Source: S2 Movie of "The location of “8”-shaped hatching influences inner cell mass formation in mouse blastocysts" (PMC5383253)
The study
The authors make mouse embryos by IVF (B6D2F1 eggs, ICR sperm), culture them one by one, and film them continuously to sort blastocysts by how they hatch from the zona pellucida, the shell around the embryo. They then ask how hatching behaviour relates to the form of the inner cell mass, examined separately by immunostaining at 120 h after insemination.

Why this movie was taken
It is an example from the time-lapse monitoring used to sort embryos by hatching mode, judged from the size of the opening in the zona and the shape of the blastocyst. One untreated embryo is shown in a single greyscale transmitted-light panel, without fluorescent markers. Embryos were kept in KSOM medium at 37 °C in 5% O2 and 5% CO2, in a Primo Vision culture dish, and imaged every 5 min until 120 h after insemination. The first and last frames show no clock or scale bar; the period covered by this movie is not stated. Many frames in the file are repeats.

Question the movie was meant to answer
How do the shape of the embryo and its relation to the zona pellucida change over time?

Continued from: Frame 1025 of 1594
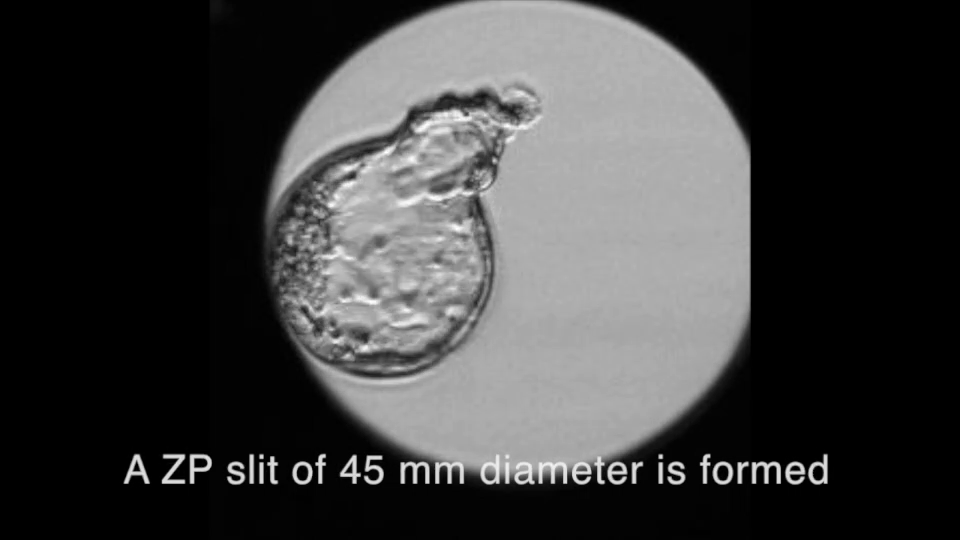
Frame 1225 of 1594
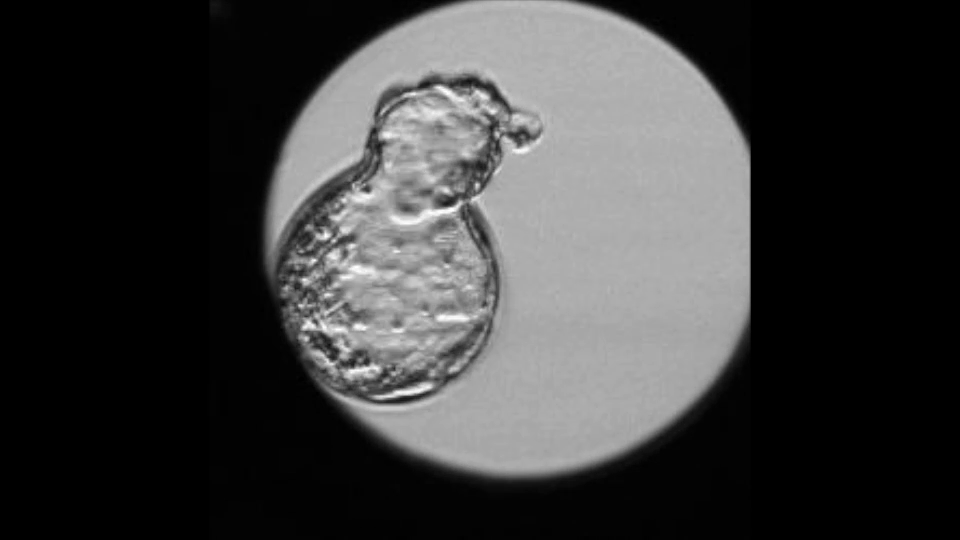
The blastocyst refills its shrunken outer lobe and now straddles the zona with a constricted waist, so escape is advancing again. The unchanged first half of the interval is a held image, not a biological pause. After it, the pleated lobe rounds up over several steps, its free surface smoothing except for a scalloped far edge. Refilling is then interrupted: lobe and enclosed part shrink together in one abrupt step, the lobe losing more than a tenth of its width, before both regrow with one smaller setback. Ion pumping behind a resealed epithelium fits the slow gains and a brief leak the sudden loss; the shared drop suggests that one blastocoel spans the opening.

The enclosed part ends near its former size, so the embryo's gain is mainly outside, where no shell resists the pressure. The zona still grips the waist, with its edge clear on one side, so the slit now probably limits passage. The waist is broad, however. In a related mouse study, narrow '8'-shaped hatching was defined by openings below 25 µm and two nearly equal cavities (PMC4682972), which this embryo does not resemble.

The old vesicle stays attached and swings toward the lobe's flank as the lobe swells. The granular cap remains inside; its inner edge sharpens, then becomes streaky and spread along the wall, perhaps by tilt or stretching. The trophectoderm away from the cap therefore still leads.

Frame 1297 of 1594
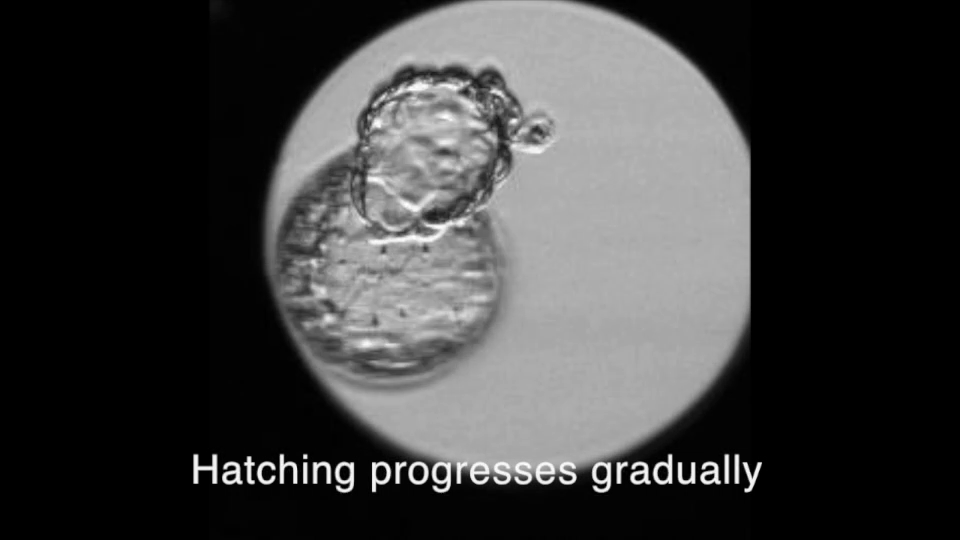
The blastocyst is pushing more of itself out through the slit, and the escaped trophectoderm now balloons over the rim of the zona. The outer lobe widens by roughly a third over most of the interval, as expected if ion pumping keeps filling a blastocoel shared across the opening. Its cells bulge into a scalloped border, so the wall is not fully taut despite the growth.

The lobe's lower edge spreads over the enclosed part and hides the waist. Some of this is probably tilt, because the enclosed part loses its sharp outline and looks shorter while keeping its width; its real volume loss cannot be judged. The granular cap blurs too but stays inside on its original side, so there is no sign that it is leaving.

At the very end the embryo deflates abruptly: the lobe loses about a tenth of its width, leaving it roughly a fifth wider than at the start, and the enclosed part's far end draws in too. A brief leak or wall contraction is likely, as in earlier drops. A fold or inner wall separates from the lobe's lower margin. The caption's "gradually" fits the overall growth, not this step. The old vesicle remains attached to the flank.

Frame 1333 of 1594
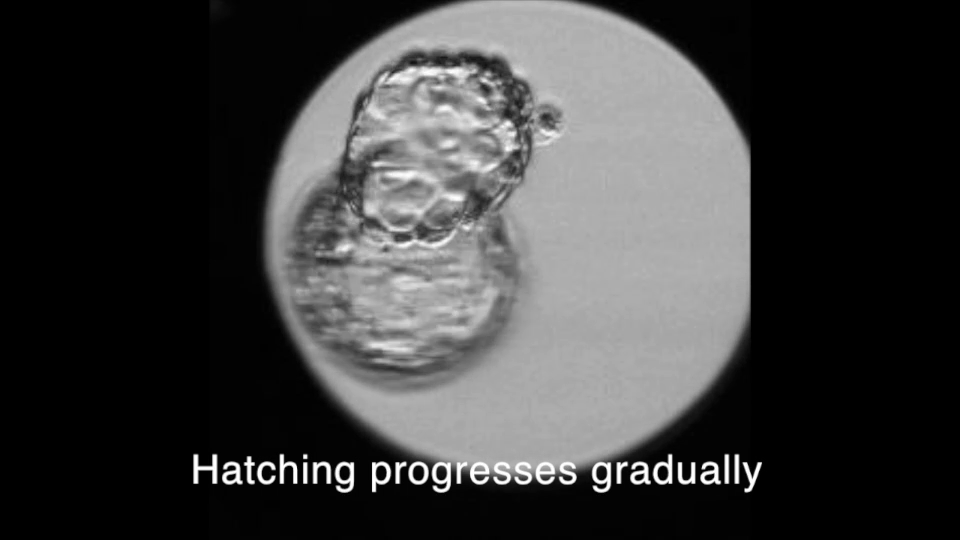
The blastocyst refills its escaped trophectoderm after the last deflation and carries it past its previous size, so hatching advances again. The outer lobe grows by almost a fifth across, fairly evenly through the interval, and overlaps the enclosed part more. Continued ion pumping into a resealed cavity would do this, perhaps with fluid and wall also moving through the slit. Broad polygonal cells become clearer across the lobe, as expected of an epithelium spreading under pressure, though its margin remains scalloped. The line I called a fold or inner wall now joins these outlines, so it was more likely a set of cell borders.

The enclosed part keeps about the same width, so it has not clearly emptied. Late on it shifts slightly and blurs, while a hazy rim appears outside its cells on both sides. The cells may be starting to draw away from the zona, but tilt or defocus could look alike. The granular cap remains inside, still indistinct. The old vesicle now sits tighter against the lobe, its neck probably covered by the swelling wall.

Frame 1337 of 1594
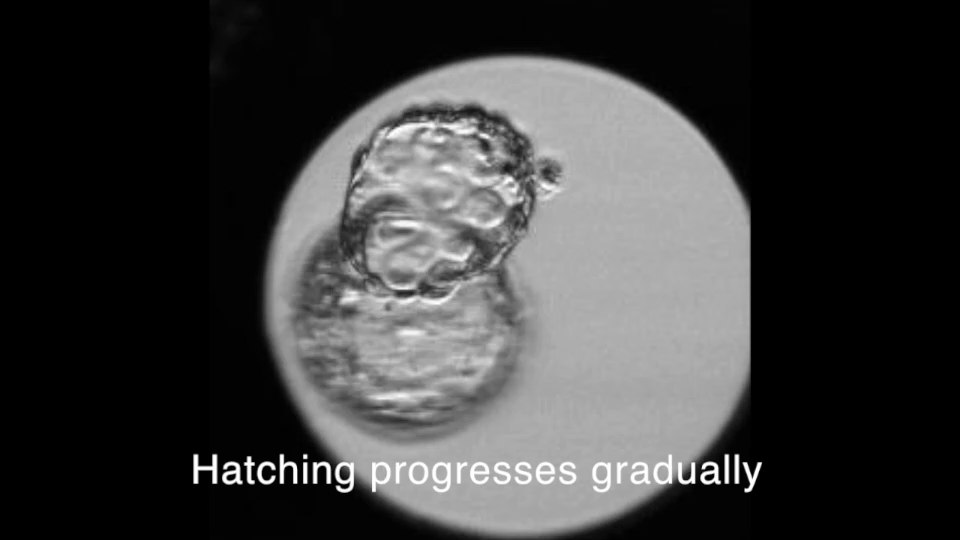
The blastocyst is essentially holding its hatching position, with its escaped lobe still inflated and the slit still gripping the embryo. The lobe and the enclosed part keep their size and overlap; their apparent displacement is shared with the well, so it is a shift of the field rather than cell movement. Pumping into the blastocoel probably still roughly balances leakage and wall tension, since the epithelium shows no collapse.

Only the trophectoderm's fine pattern differs. Near the slit, the border between two broad polygonal cells becomes less distinct, while a rounded cell outline toward the vesicle's side sharpens. Flexing of the thin wall or a small change of focus could do this; no division or cell exchange is evident. The old vesicle stays attached but looks more compact and less clear, perhaps from tilt or continuing degeneration. The hazy rim around the enclosed cells persists without widening, so withdrawal from the zona remains unproven.

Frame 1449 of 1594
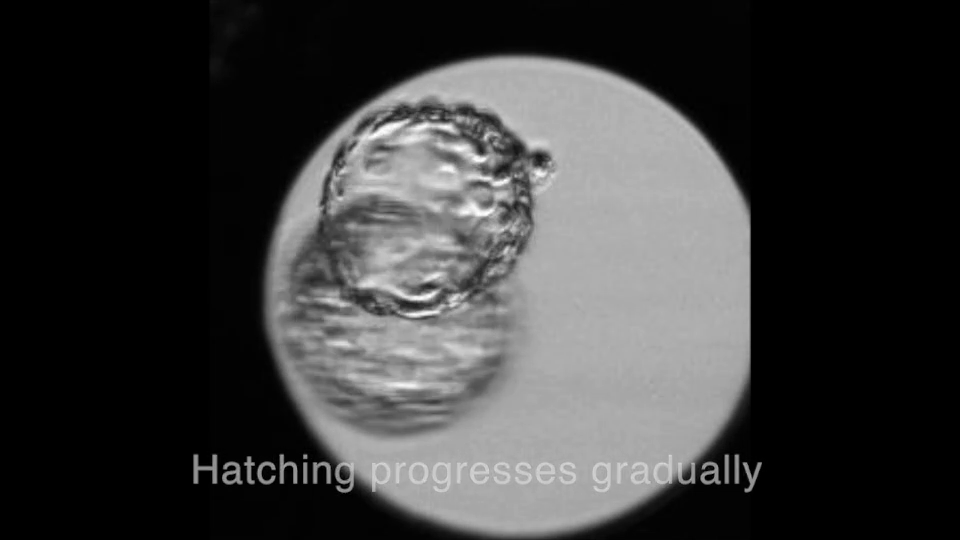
The blastocyst's escaped trophectoderm goes through one more small deflation and refilling, and ends larger and rounder than before. The lobe first swells, then quickly loses roughly a tenth or more of its width, and regrows more slowly to finish about 10% wider than at the start. Quick loss and gradual recovery again fit a brief fluid leak or actomyosin contraction, followed by ion pumping behind a resealed epithelium. "Holding" in my last note was therefore only momentary.

During the shrinkage, a small rounded outline bulges at the lobe's edge beside the enclosed part, then flattens into the border as the lobe refills: probably a slackened cell or fold pulled taut.

The lobe now overlaps more of the enclosed part, whose rim probably makes the dark arc seen through it. The enclosed part keeps its width but is blurrier, so tilt may contribute and emptying is unproven. The granular cap can no longer be distinguished clearly, though nothing shows it leaving. The old vesicle stays attached.

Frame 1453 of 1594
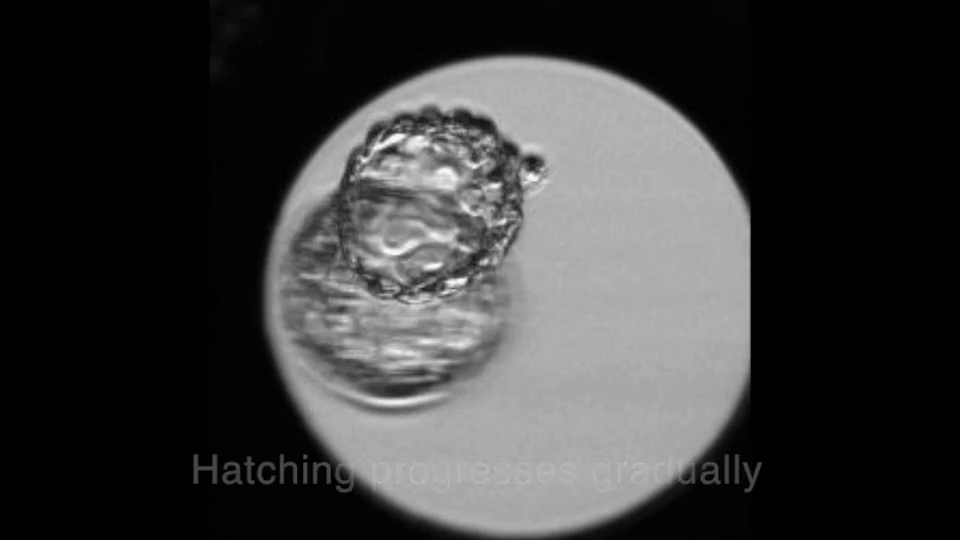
The blastocyst has abruptly deflated again, this time in both its escaped and enclosed parts, which supports the earlier reading that one blastocoel spans the slit. The outer lobe loses about 15% of its width. Its trophectoderm slackens into rounder, separately bulging cells at the margin, and wavy folds or cell borders sharpen where it overlaps the enclosed part. Such a quick loss again suggests a leak between trophectoderm cells or actomyosin contraction, though neither is directly visible.

Inside, the cells draw up from the far end of the shell, and a thin, bright, curved line now lies beyond them across a narrow gap. This is probably the zona's inner or outer edge, so the withdrawal I called unproven is now better supported, although tilt or focus may exaggerate it. The zona's end also seems to recoil toward the slit as pressure falls.

No more of the embryo has clearly come out. The slackening may ease later passage, but that is a guess. The old vesicle stays attached, and the granular cap remains indistinct.

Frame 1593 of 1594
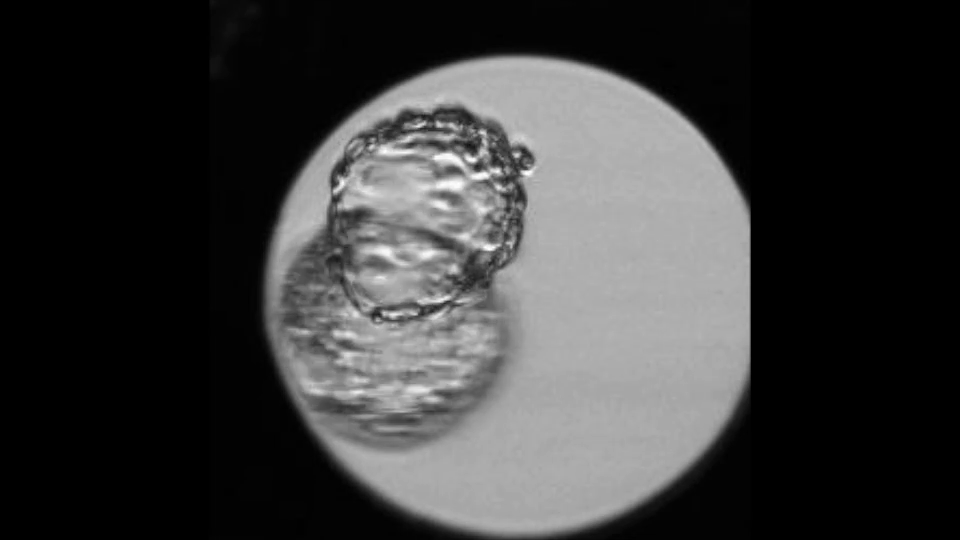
The blastocyst deflates further, then refills, and ends the movie still straddling its zona with hatching incomplete. The escaped lobe first loses roughly another 20% of its width within a few frames, while the enclosed part narrows more modestly. Both then recover gradually, with one small setback on the way, leaving the lobe slightly wider than before and longer. Their shared cycle strengthens the case for one blastocoel spanning the slit, refilled by ion pumping once any leak reseals.

The gap at the shell's far end closes and its bright line fades as the cells spread back, so the withdrawal I described was temporary. That end then extends further, probably because returning pressure stretches the zona, though tilt could contribute. Refilling therefore pushes against the shell as well as enlarging the lobe, and a large part of the embryo remains inside.

The lobe's trophectoderm becomes thinner where it overlaps the enclosed part but stays scalloped elsewhere. The old vesicle remains attached. Dark granular material persists inside near the slit, but I cannot identify it as inner cell mass.

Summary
A mouse blastocyst hatches when its sealed trophectoderm pumps ions and water into the blastocoel and presses on the zona pellucida; in other work, embryonic proteases also weaken the shell. Pressure, pumping and proteolysis are inferred here. There is no clock; at one image per 5 min, the distinct images would cover roughly 40 h, but exact times cannot be given.

The embryo began enclosed and incompletely expanded (frame 1). Between frames 88 and 289 it collapsed and refilled, stretching the zona. From then on it filled slowly and deflated suddenly, again and again. A small trophectoderm protrusion emerged by 345, with a small deflation at 328, and was captioned at 349. Escape then stalled through further deflations (397, 508, 547), one of which drew a second small bulge back. By 777 a broader bulge had emerged and the embryo was about 16% wider than at the start; it peaked at about a fifth wider by 952. Over 955–976 a multicellular lobe came out while the enclosed part narrowed by about 9%. A slit was captioned at 1025. The lobe shrank (994), then grew in steps, with deflations at 1180, 1297, 1378 and 1453, and refilling by 1593. Hatching remained incomplete. The granular cap, possibly containing the inner cell mass, lay away from the exit while it could be seen.

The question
The movie answers this partly. The blastocyst goes from a sphere inside an intact zona (frame 1) to a stretched sphere with a narrow-necked vesicle outside (349), then a second, broader bulge (777), a multicellular lobe (977), and two joined parts gripped by a broad slit (1225). The lobe later overlaps the enclosed part (1297), which still occupies the shell at the end (1593). Change is stepwise and partly reversible: about fifteen abrupt shrinkages interrupt slow growth. Most before the lobe escaped were 3–5% in diameter, or roughly 10–15% in volume; in earlier mouse work, contractions below 20% of volume favoured hatching (cited in PMC6334947).

Opening size is not clear: its edges are mostly unresolved, and the captioned slit length is the authors' measurement. At about 45 µm it exceeds the 25 µm limit used elsewhere for '8'-shaped hatching (PMC4682972). The authors' companion movie of an 8-shaped blastocyst shows a much tighter neck that persists. Tilt, defocus and overlap limit volume judgements, and one embryo of each kind cannot establish a difference between hatching modes.

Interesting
1. Escaped and enclosed parts deflate and refill together. The second bulge shrinks with the embryo (694, 811), and later so does the lobe (1180, 1297, 1453–1593). This suggests one blastocoel spanning the opening, with leaks affecting both parts. I am fairly sure of the coupling; the cause of each drop is not visible. The first vesicle is the exception: it stays round through drops at 397 and 508, so its narrow neck may block backflow. Fluorescent dextran in the cavity, with optical sectioning and membrane labels, would show continuity and leakage.

2. Three successive deflations begin at almost the same diameter (388, 505, 544), and the next large ones at a second, about 10% larger one (688, 808). The embryo passes the first limit just as the second bulge appears. Wall or shell may leak or yield at a set stretch, which then shifts as the zona weakens. The pattern is measured, but from few events; the cause is speculative. Pressure measurement, labelled junctions, a labelled zona with protease inhibition, or laser-made holes of set size would test it.

3. The escaped trophectoderm stays scalloped even as it grows (1297, 1593), whereas the enclosed wall was smooth when expanded (777). Without the shell's support, cell shape may depend more on cortical tension. The pattern is clear, the mechanism uncertain. Live actin and junction imaging, laser cuts, and comparison with zona-free blastocysts would test it.

